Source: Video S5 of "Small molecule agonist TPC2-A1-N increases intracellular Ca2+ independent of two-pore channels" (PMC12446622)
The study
The authors apply TPC2-A1-N, a membrane-permeable small molecule described as an activator of the two-pore channel TPC2, to cultured cells with or without two-pore channels (TPC1 and TPC2), and measure calcium and sodium.

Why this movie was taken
It adds a second kind of calcium measurement to the dye recordings. Mouse embryonic fibroblasts were transfected with TPC1-GCaMP7f (white, brighter when calcium rises), which places the sensor on the cytosolic side of endo-lysosomal compartments; where the signal sits therefore reflects where the construct is targeted. Videos S5 and S6 cover wild-type and TPC1/2 double-knockout cells; this one is probably wild type, but the file does not say. Live Airyscan confocal imaging, 63x objective, one image every 30 s, clock in min:s, 0:00 to 10:30. Cells start in calcium-free buffer, untreated; 20 µM TPC2-A1-N is added at about 2:30, 2.5 µM ionomycin (a calcium ionophore) at about 5:00, and 2 mM calcium at about 7:30. Scale bar 5 µm.

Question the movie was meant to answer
Does the reporter's fluorescence change during each treatment, and if so how, when and where?

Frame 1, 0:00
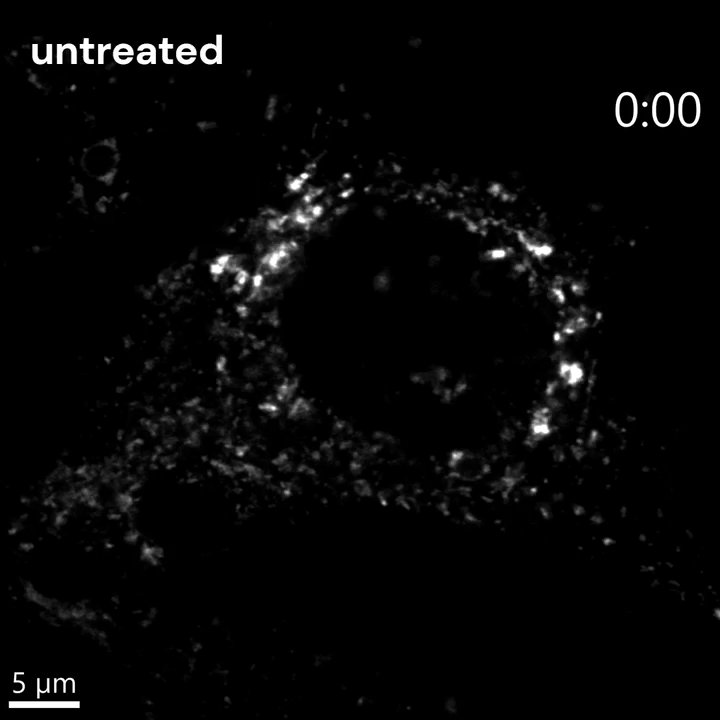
This fibroblast carries its calcium sensor on the cytosolic face of endosomes and lysosomes, acidic organelles that store calcium and can release it through channels in their membranes. In other work, TPC2 is one such channel: the messenger NAADP favours calcium passage through it, and TPC2-A1-N is described as mimicking that action. Because GCaMP7f is fused to TPC1, it should sense calcium just outside these organelles, whether it leaves their lumen or arrives from elsewhere in the cytosol. The experiment asks first whether the agonist raises that calcium. Ionomycin then tests release from internal stores without external calcium, and restoring calcium should let it enter through the ionophore, showing whether the sensor can still respond.

At rest, TPC1-GCaMP7f marks many small compartments crowded around a dark nucleus about 20 µm across and scattered into the thinner cytoplasm. A few show a bright rim around a dark lumen, as expected for a membrane-bound sensor on enlarged endosomes or lysosomes. The faint patches within the nuclear outline are probably organelles lying above or below it. The brightest clusters beside the nucleus need not have high calcium, since one frame cannot separate calcium from the amount of sensor or the crowding of organelles. This is the baseline for later comparison.

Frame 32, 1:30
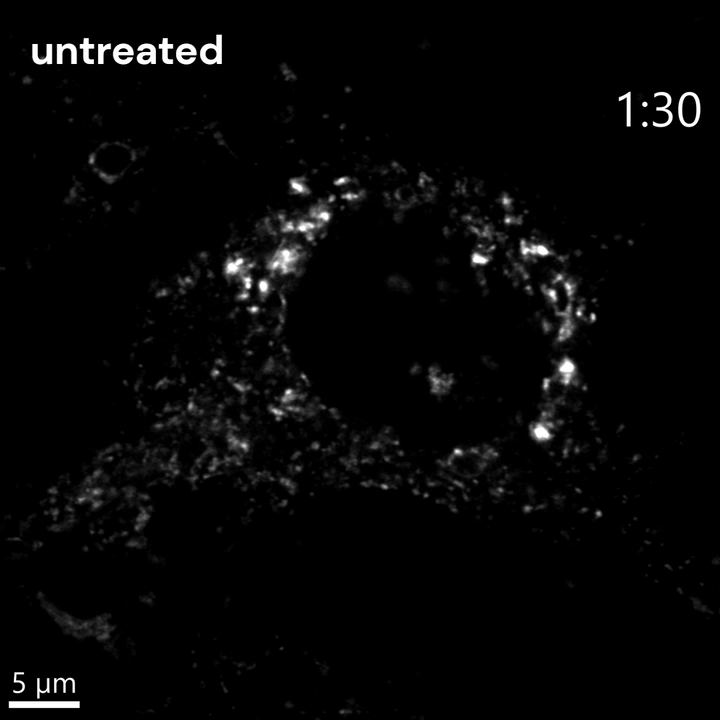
The untreated cell holds a steady resting state: its endo-lysosomes keep moving, but TPC1-GCaMP7f does not brighten or dim across the population, so there is no sign of a spontaneous, cell-wide calcium rise at this sampling rate. Brief local releases between images would be missed.

The bright clusters beside the nucleus largely keep their places, while the small compartments in the thinner cytoplasm rearrange from image to image, too fast to follow individually at 30 s. Motor transport along microtubules probably drives much of this, as in other cells. The scattered patch within the nuclear outline gathers into a tighter clump, which supports the earlier reading of organelles above or below the nucleus. Rims around dark lumens persist or become clearer in several places, probably as vesicles move into the focal plane.

Single spots can therefore brighten simply by moving, clustering or changing focus. A convincing calcium response to the agonist should brighten many compartments together, without needing them to move.

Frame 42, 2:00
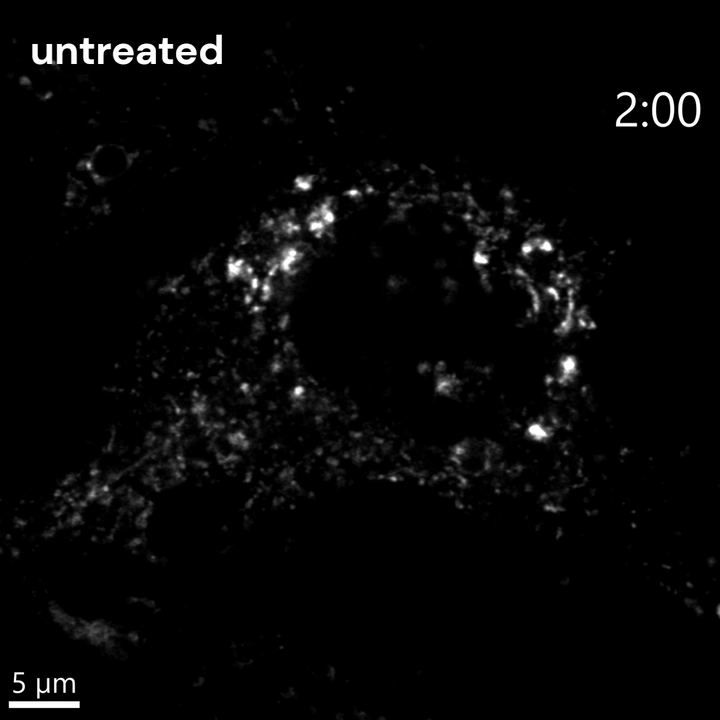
The untreated cell stays at its resting calcium level. TPC1-GCaMP7f shows no shared rise or fall across the endo-lysosomes, so this image, probably the last before the agonist, closes a stable baseline.

What changes is the organelles' shape and arrangement. On the side of the nucleus away from the thinner cytoplasm, sensor-bearing membrane now forms thin curved strands a few micrometres long, where spots and short rims lay 30 s earlier. These could be tubules drawn out of endosomes, which motors do in other cells, or the walls of enlarged vesicles cut at a new level; one optical section cannot decide. The large vesicle below the nucleus loses its crisp rim, probably by shifting in focus.

One compact spot at the nuclear edge stands out more strongly while its neighbours do not. A local calcium release is possible, but movement or clustering explains it equally well, so it sets the background against which the agonist must be judged.

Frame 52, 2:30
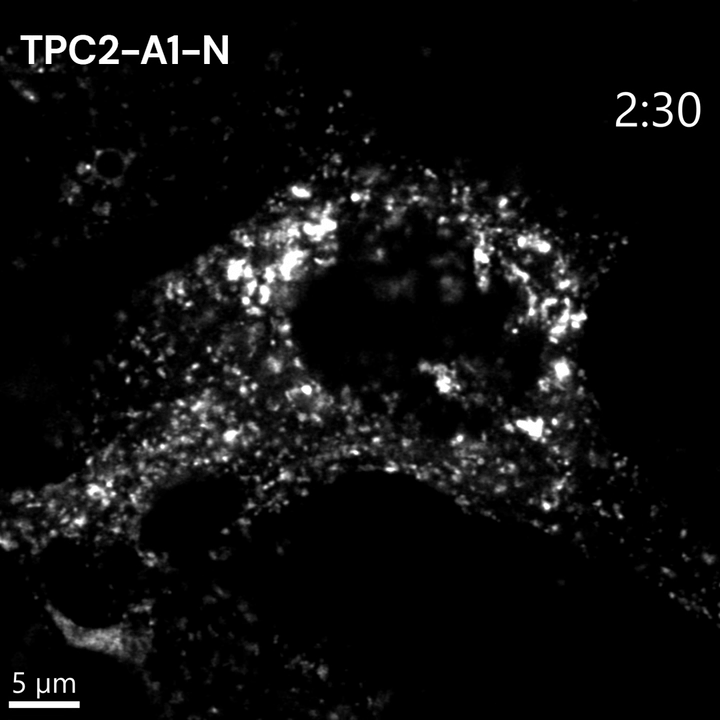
Calcium next to the endo-lysosomes rises across the cell in the first image labelled TPC2-A1-N. TPC1-GCaMP7f brightens together, nearly threefold over the field, in the clusters beside the nucleus, the clump within its outline and the small compartments out into the thin processes. Many clusters brighten without moving, which meets the test set at baseline. The rise takes less than one 30 s interval, so its starting point and any spread are missed.

With calcium-free buffer outside, the calcium probably comes from internal stores. Release through TPC2 is one candidate, but the ER could supply or amplify it, as it does in HEK-293 cells given this agonist (PMC13462750), and an action independent of TPCs would look the same. Only the knockout cells can test that.

The large vesicle below the nucleus is no longer recognizable, so a small focus shift may contribute. However, the ringed vesicle in the apparent neighbouring cell stays sharp, which argues against a purely optical change. Its rim gains only about a third, whereas the small compartments around it roughly double, so that cell probably responds too and single organelles differ in how much they brighten.

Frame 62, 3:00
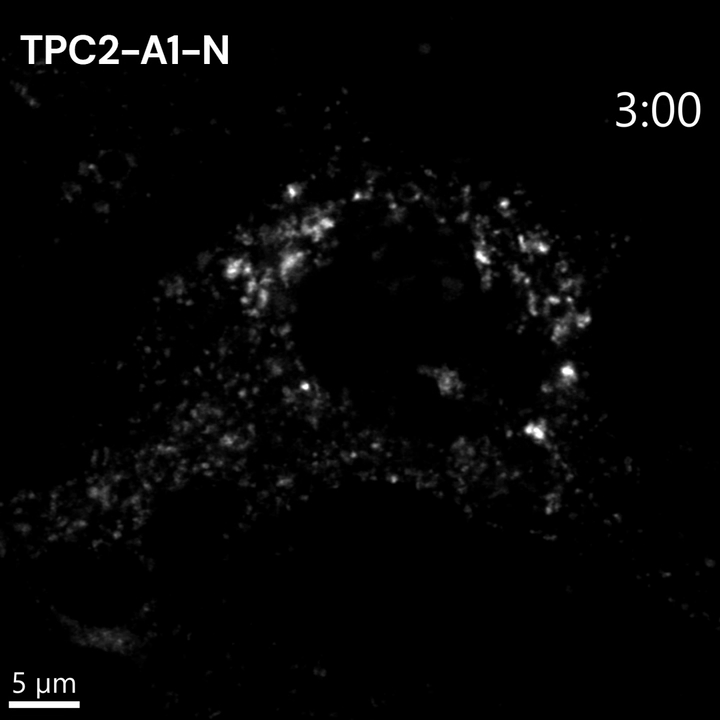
The calcium rise is brief: although the agonist is still labelled as present, calcium next to the endo-lysosomes falls within one 30 s interval. TPC1-GCaMP7f dims together in the perinuclear clusters, the clump within the nuclear outline and the small compartments of the processes, and most regions drop slightly below their untreated level, so the whole rise has been undone. Many clusters keep their places, so the fall cannot be mainly organelle movement.

Removal now outpaces release. Pumps in the ER and plasma membrane probably clear the calcium, while depleted stores or closing channels could end the supply; the calcium-free buffer offers no replacement. GCaMP7f itself usually releases calcium within seconds, so the sensor should not hide a faster decay.

A few compact spots beside the nucleus stay bright, through dense sensor or lingering local calcium. The neighbour's ringed vesicle keeps its place and size but falls to less than half its untreated brightness, and the compartments around it dim as well. That cell's calcium probably rose and fell too, although a small focus change could add to the dimming.

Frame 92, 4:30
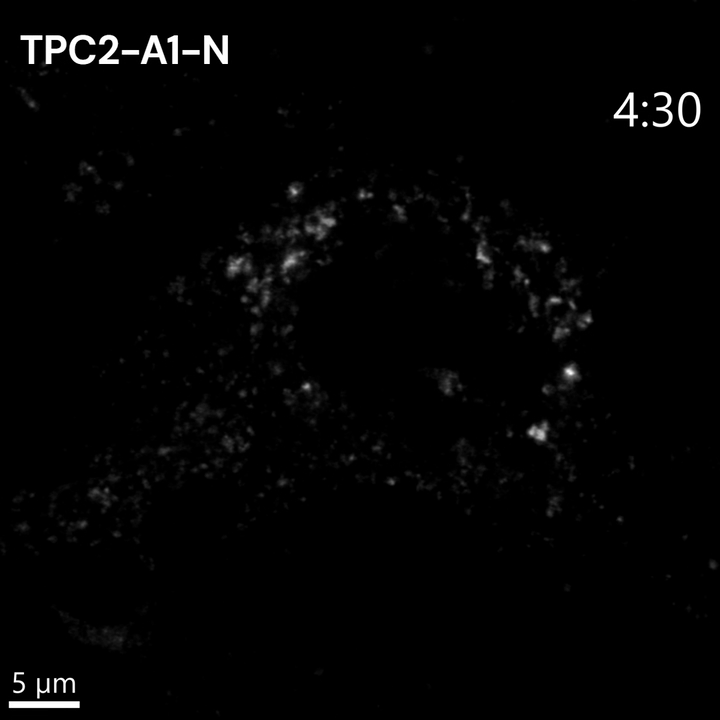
Calcium beside the endo-lysosomes keeps falling while the agonist is still labelled as present, and the fall slows. TPC1-GCaMP7f dims most in the first 30 s, then more gently, in the perinuclear clusters, the clump within the nuclear outline and the processes alike, ending below 40% of its untreated level. No second shared rise appears, so the cell gives one transient rather than oscillations resolvable at this sampling. Continued clearance with little release could take calcium below rest. Slight cytosolic acidification, which also dims GCaMP, or bleaching could add to the loss, but the untreated cell lost only about 6% over two minutes, so bleaching at that rate is too slow.

The endo-lysosomes have also nearly stopped moving. Even the small compartments of the thin processes, which were rearranged in every earlier image, now hold the same pattern from 3:00 to 4:30. In HeLa cells this agonist likewise slows lysosomes (PMC9346130). The preceding calcium rise or an energy shortage could halt transport here, but that is a guess.

The steady outlines argue against movement or a large focus shift as the cause of dimming. The compact bright spots fade too but mostly remain the brightest, which favours dense sensor over lingering local calcium.

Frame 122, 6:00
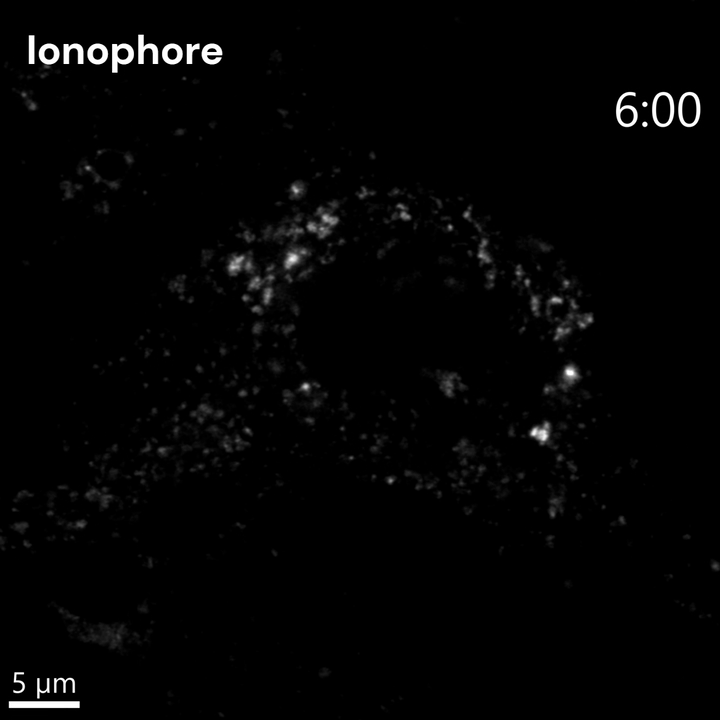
Calcium beside the endo-lysosomes begins a slow, shared rise once the ionophore is labelled. TPC1-GCaMP7f stops falling at 5:00 and then climbs a little with each image, gaining about a quarter over the field by 6:00, in the perinuclear clusters, the clump within the nuclear outline and the neighbour's vesicle rim. It is still below half its untreated level. One patch outside the nuclear edge and the near part of one process fade and blur instead, which fits those parts leaving focus. The other organelles keep their places and outlines, and the gain is shared by both cells, so refocusing alone is an unlikely cause.

Ionomycin in calcium-free buffer often releases stored calcium in other cells. A small ramp rather than a sharp peak may mean that the agonist and lack of external calcium left little to release, or that the ionophore arrives slowly while pumps keep clearing. Recovery from an earlier acidification could also brighten the sensor. Ionomycin carries calcium poorly from acidic lumens, so the lysosomes need not be empty. Restoring calcium should show how far the sensor can still respond.

The organelles, including those in the processes, stay as still as they became under the agonist, so the ionophore did not start the arrest.

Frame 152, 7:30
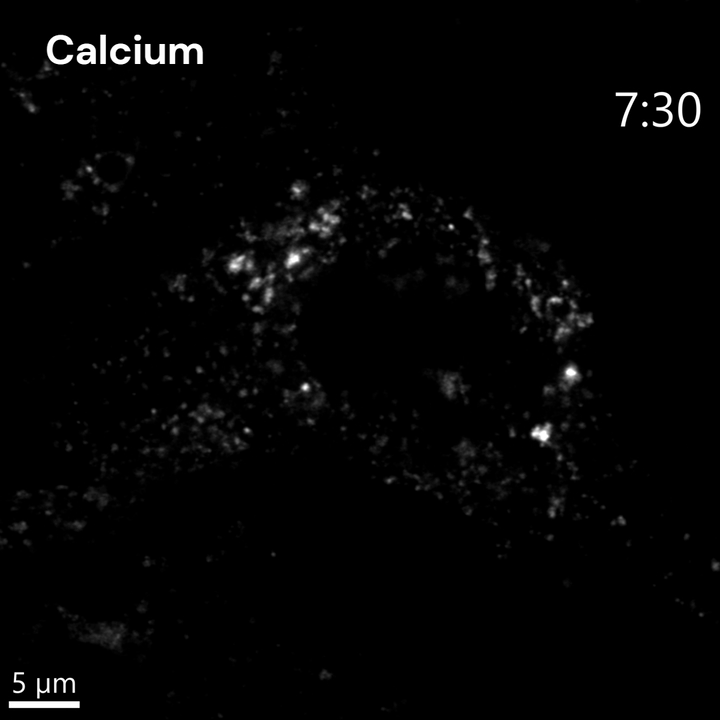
Calcium beside the endo-lysosomes keeps creeping upward through the rest of the ionophore period. TPC1-GCaMP7f gains about another quarter by 7:30 in the perinuclear clusters, the clump within the nuclear outline and the neighbour's vesicle rim, bringing the field to roughly one and a half times its 4:30 low but only a little over half its untreated level. The rise nearly levels off between the last two images. Patches in one thin process soften and dim, which fits that part leaving focus.

The ionophore therefore probably releases or admits a little calcium that pumps almost match, from stores already partly spent. The first image labelled calcium adds only a few percent. With ionomycin present, restored calcium should enter within seconds, so this image was probably taken before it had mixed and reached the cell. Ionophore failure or an unresponsive sensor is not excluded; the next images should tell.

The slow recovery also shows that bleaching does not dominate the signal. Clusters, the ringed vesicle beside the nucleus and even small peripheral compartments hold their places for 90 s, so the transport arrest that began under the agonist persists.

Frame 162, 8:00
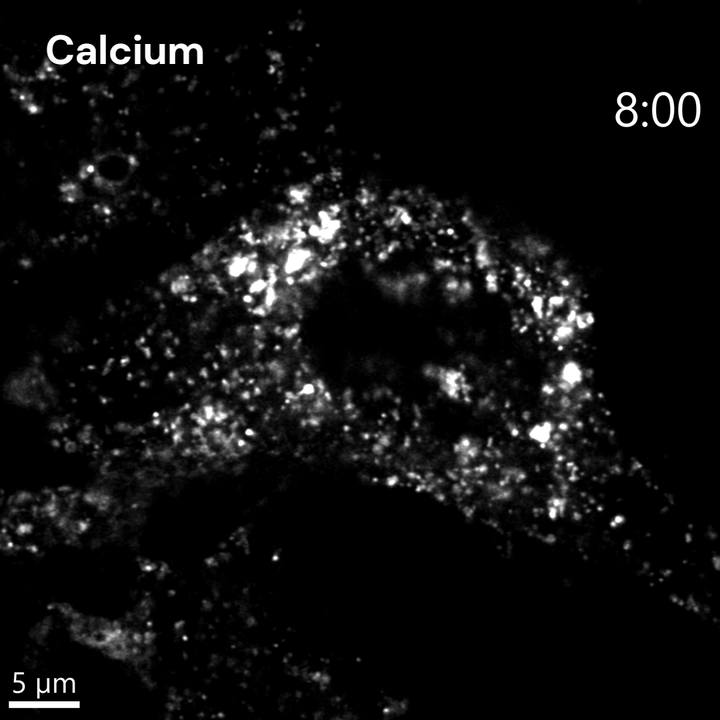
Calcium now floods the cytosol, reaching endo-lysosomes throughout the cell within one 30 s interval of the last image. TPC1-GCaMP7f brightens about fivefold over the field, in the perinuclear clusters, the clump within the nuclear outline and the thin processes, and many compartments too dim to see before now appear. Most landmarks keep their places, and the neighbour's vesicle rim brightens at the same size, so refocusing cannot explain it. The nucleus stays dark because it lacks sensor, not necessarily calcium.

Ionomycin probably carries external calcium across the plasma membrane. Store-operated channels could add to it, but in HEK-293 cells this agonist empties the ER and yet suppresses that entry (PMC13462750). The sensor clearly works, so its failure cannot explain the small, slow ionophore rise; little releasable calcium, or pumps keeping pace with slow release, remains likely. The 7:30 image probably did precede mixing.

The field reaches about the same brightness as in the first agonist image. Because calcium from outside lights the same organelles, the earlier agonist signal's location alone cannot identify its source. The brightest clusters look saturated, hiding their full rise and making the two peaks hard to compare.

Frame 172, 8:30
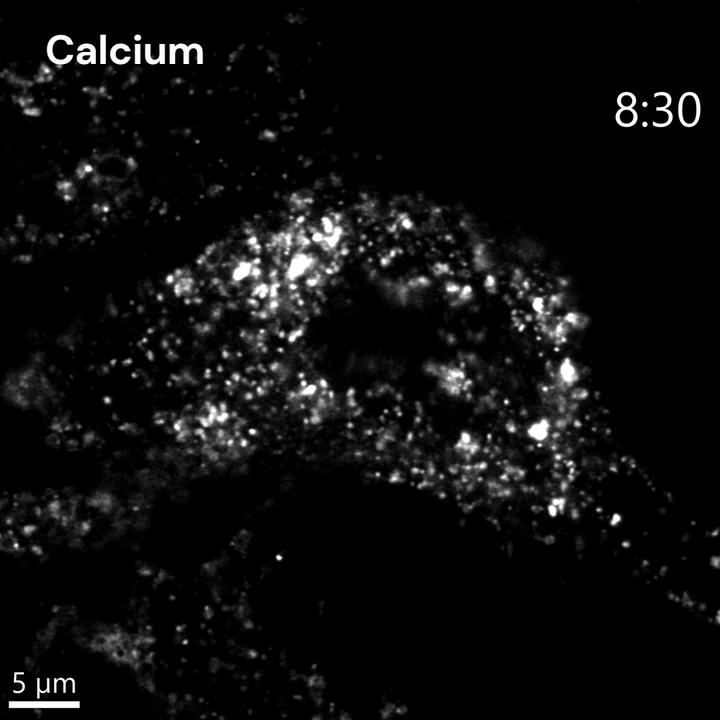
The cell keeps its calcium high, and the rise is at most beginning to ease. TPC1-GCaMP7f stays bright in the perinuclear clusters, the small compartments and the processes. This differs from the agonist response, which had turned around within one 30 s interval: ionomycin and external calcium can keep supplying the cytosol, so pumps probably work against continuing entry.

The organelles are also drawing together. Neighbouring compartments keep their pattern while the whole field shortens by about 1% toward the cell's interior, a movement absent before calcium was restored. Calcium-activated actomyosin contraction is a likely cause, though nothing here reports it.

The largest clusters beside the nucleus lose some of their saturated area, and the group at the cell's outer edge dims and breaks into smaller spots. Meanwhile, a pair within the nuclear outline and a cluster below the nucleus become brighter and sharper. These mixed changes suggest that the moving cell or a small focus shift overlies any real decline, and saturation still hides the true level in the brightest clusters.

The neighbour's ringed vesicle fades and looks flatter while compartments beside it brighten. It may be deforming or leaving the focal plane, so its dimming alone is weak evidence for falling calcium.

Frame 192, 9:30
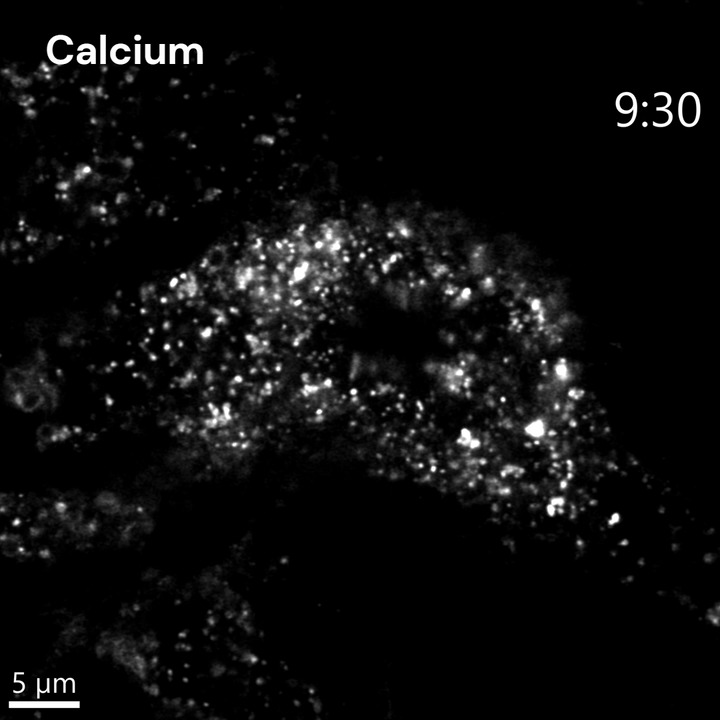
The cell keeps calcium high around its endo-lysosomes two minutes after the calcium label appeared, with at most a slow, uneven decline. TPC1-GCaMP7f loses more of its saturated area in the largest perinuclear clusters, but many small compartments stay bright and the cluster below the nucleus gains. This supports continuing entry through ionomycin nearly balanced by pumps, whereas the agonist transient had no external supply. Partial calcium clearance, bleaching or refocusing could each explain the fading.

The organelle field keeps shrinking inward, by a little under 1% per image. At the same time the cell's upper margin and the far end of the thin process blur, while organelles on the opposite side resolve into discrete round spots and a ringed vesicle appears in a formerly hazy patch. Small spots now cover part of the dark nuclear area. Calcium-driven actomyosin contraction could thicken the cell this way. Focus drift may add to the blurring, but it would not readily pull the tracked organelles toward one another.

The neighbour's vesicle rim keeps fading while spots beside it stay bright, so it probably deforms or leaves focus rather than reporting falling calcium.

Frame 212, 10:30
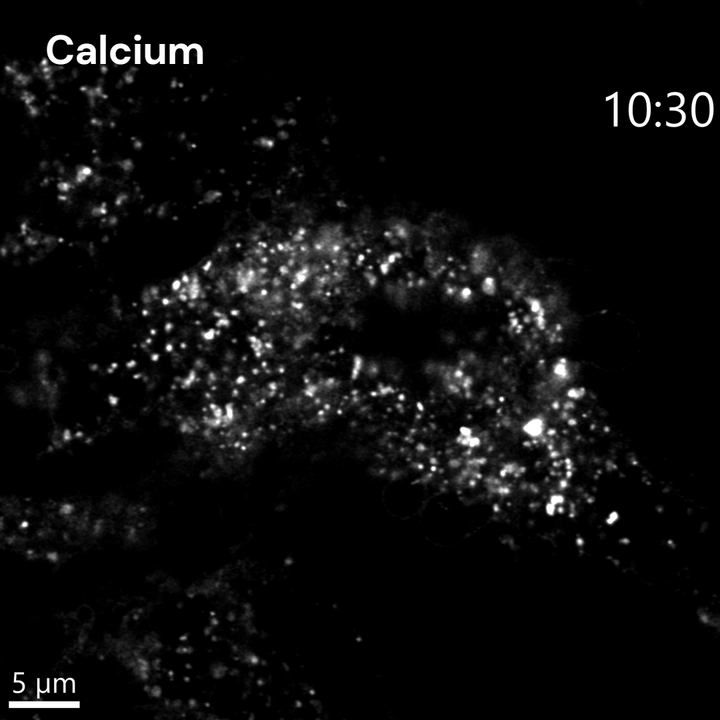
Calcium around the endo-lysosomes remains high but eases unevenly three minutes after the calcium label appeared. TPC1-GCaMP7f dims most in the crowded perinuclear group, where the largest bright spot shrinks and haze replaces discrete organelles, while compact clusters on the other side of the nucleus hold nearly steady. Since cytosolic calcium should fall more evenly, refocusing or organelle movement probably causes much of this local loss, perhaps with some clearance or bleaching. A short rod at the nuclear edge sharpens in place, which also fits refocusing.

By 10:30 the cell margin carries faint, thin loops about 3–5 µm across that enclose dark space. They look like plasma-membrane blebs, which calcium overload can cause by weakening the cortex's hold on the membrane. The inward shift of the organelles is nearly over. Blebs modestly favour my earlier contraction idea, though a focus shift could also reveal them. Their faint signal could be sensor at the cell surface, perhaps delivered by lysosome exocytosis; that is a guess.

Overall, the cell gave a brief, strong rise with agonist, a slow and small one with ionomycin alone and a sustained one with external calcium; the source of the first remains unresolved.

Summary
This fibroblast carries TPC1-GCaMP7f on the cytosolic face of its endo-lysosomes, where it reports calcium just outside them. From 0:00 to 2:00 the organelles moved and changed shape, but the population showed no shared calcium rise. At 2:30, the first agonist image, calcium rose throughout the cell within one 30 s interval, nearly tripling the signal. By 3:00 it had fallen slightly below its untreated level, and by 4:30 to under 40% of it, probably as pumps outpaced a limited release; with calcium-free buffer outside, internal stores are the likely source. From about 3:00 the organelles nearly stopped moving. From 5:00 to 7:30, under ionomycin alone, the signal rose slowly by about half yet stayed well below the untreated level, perhaps because little releasable calcium remained. At 8:00, after calcium was restored, it probably entered through ionomycin, brightening organelles cell-wide about fivefold. The signal stayed high to 10:30, fading unevenly as the organelles drew inward and the section shifted. Many then appeared as discrete round spots, and faint loops bordered the cell.

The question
The movie answers when and where clearly for this cell, but the mechanism only partly. Compared with 2:00, TPC1-GCaMP7f brightens at 2:30 in the perinuclear clusters and processes, then dims from 3:00 to 4:30. Ionophore alone gives a gradual, partial rise (5:00 to 7:30), except where part of a process leaves focus. Calcium gives a strong rise at 8:00 that persists, unevenly, to 10:30; 7:30 probably precedes mixing. Other cell parts in the field also brighten at 2:30 and 8:00. The sensor's location does not identify the calcium source, since external calcium lights the same organelles. The companion recording, Video S6, also has no genotype label; its cell brightens about 1.7-fold with agonist, despite an apparent focus shift, then dims. If it is the knockout, the response does not strictly require TPCs. That needs genotype confirmation, replicates and a vehicle control. Saturation, focus shifts and 30 s sampling prevent reliable amplitudes or kinetics.

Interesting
1. The cell margin carries faint 3–5 µm loops at 10:30, possibly blebs, after the organelle field has shrunk inward by about 4% since 7:30. Calcium-driven contraction and weakened cortical attachment could explain both; the loops' signal could be surface sensor delivered by lysosome exocytosis. Confidence is moderate for blebs and contraction, low for exocytosis. A membrane dye, surface LAMP1 staining, z-stacks and blebbistatin would test these.

2. Organelles almost stop moving from about 3:00, before the ionophore, and appear rounder by 10:30, whereas curved strands were present at 2:00–2:30. The companion cell's organelles also stop. The agonist slows lysosomes in HeLa cells (PMC9346130); the calcium rise, ATP loss or a direct drug effect could act here. Confidence is high for the arrest, low for its cause. Faster tracking with a calcium-insensitive lysosome marker, an ATP sensor and BAPTA loading would help.

3. The signal at 4:30 is under 40% of untreated and partly recovers under ionophore. Resting calcium may have fallen in calcium-free buffer with depleted stores, or acidification may have dimmed the sensor; steady bleaching alone would not recover. Confidence is moderate for the dip, low for its cause. A ratiometric sensor, pH control and ER-calcium sensor would separate these.

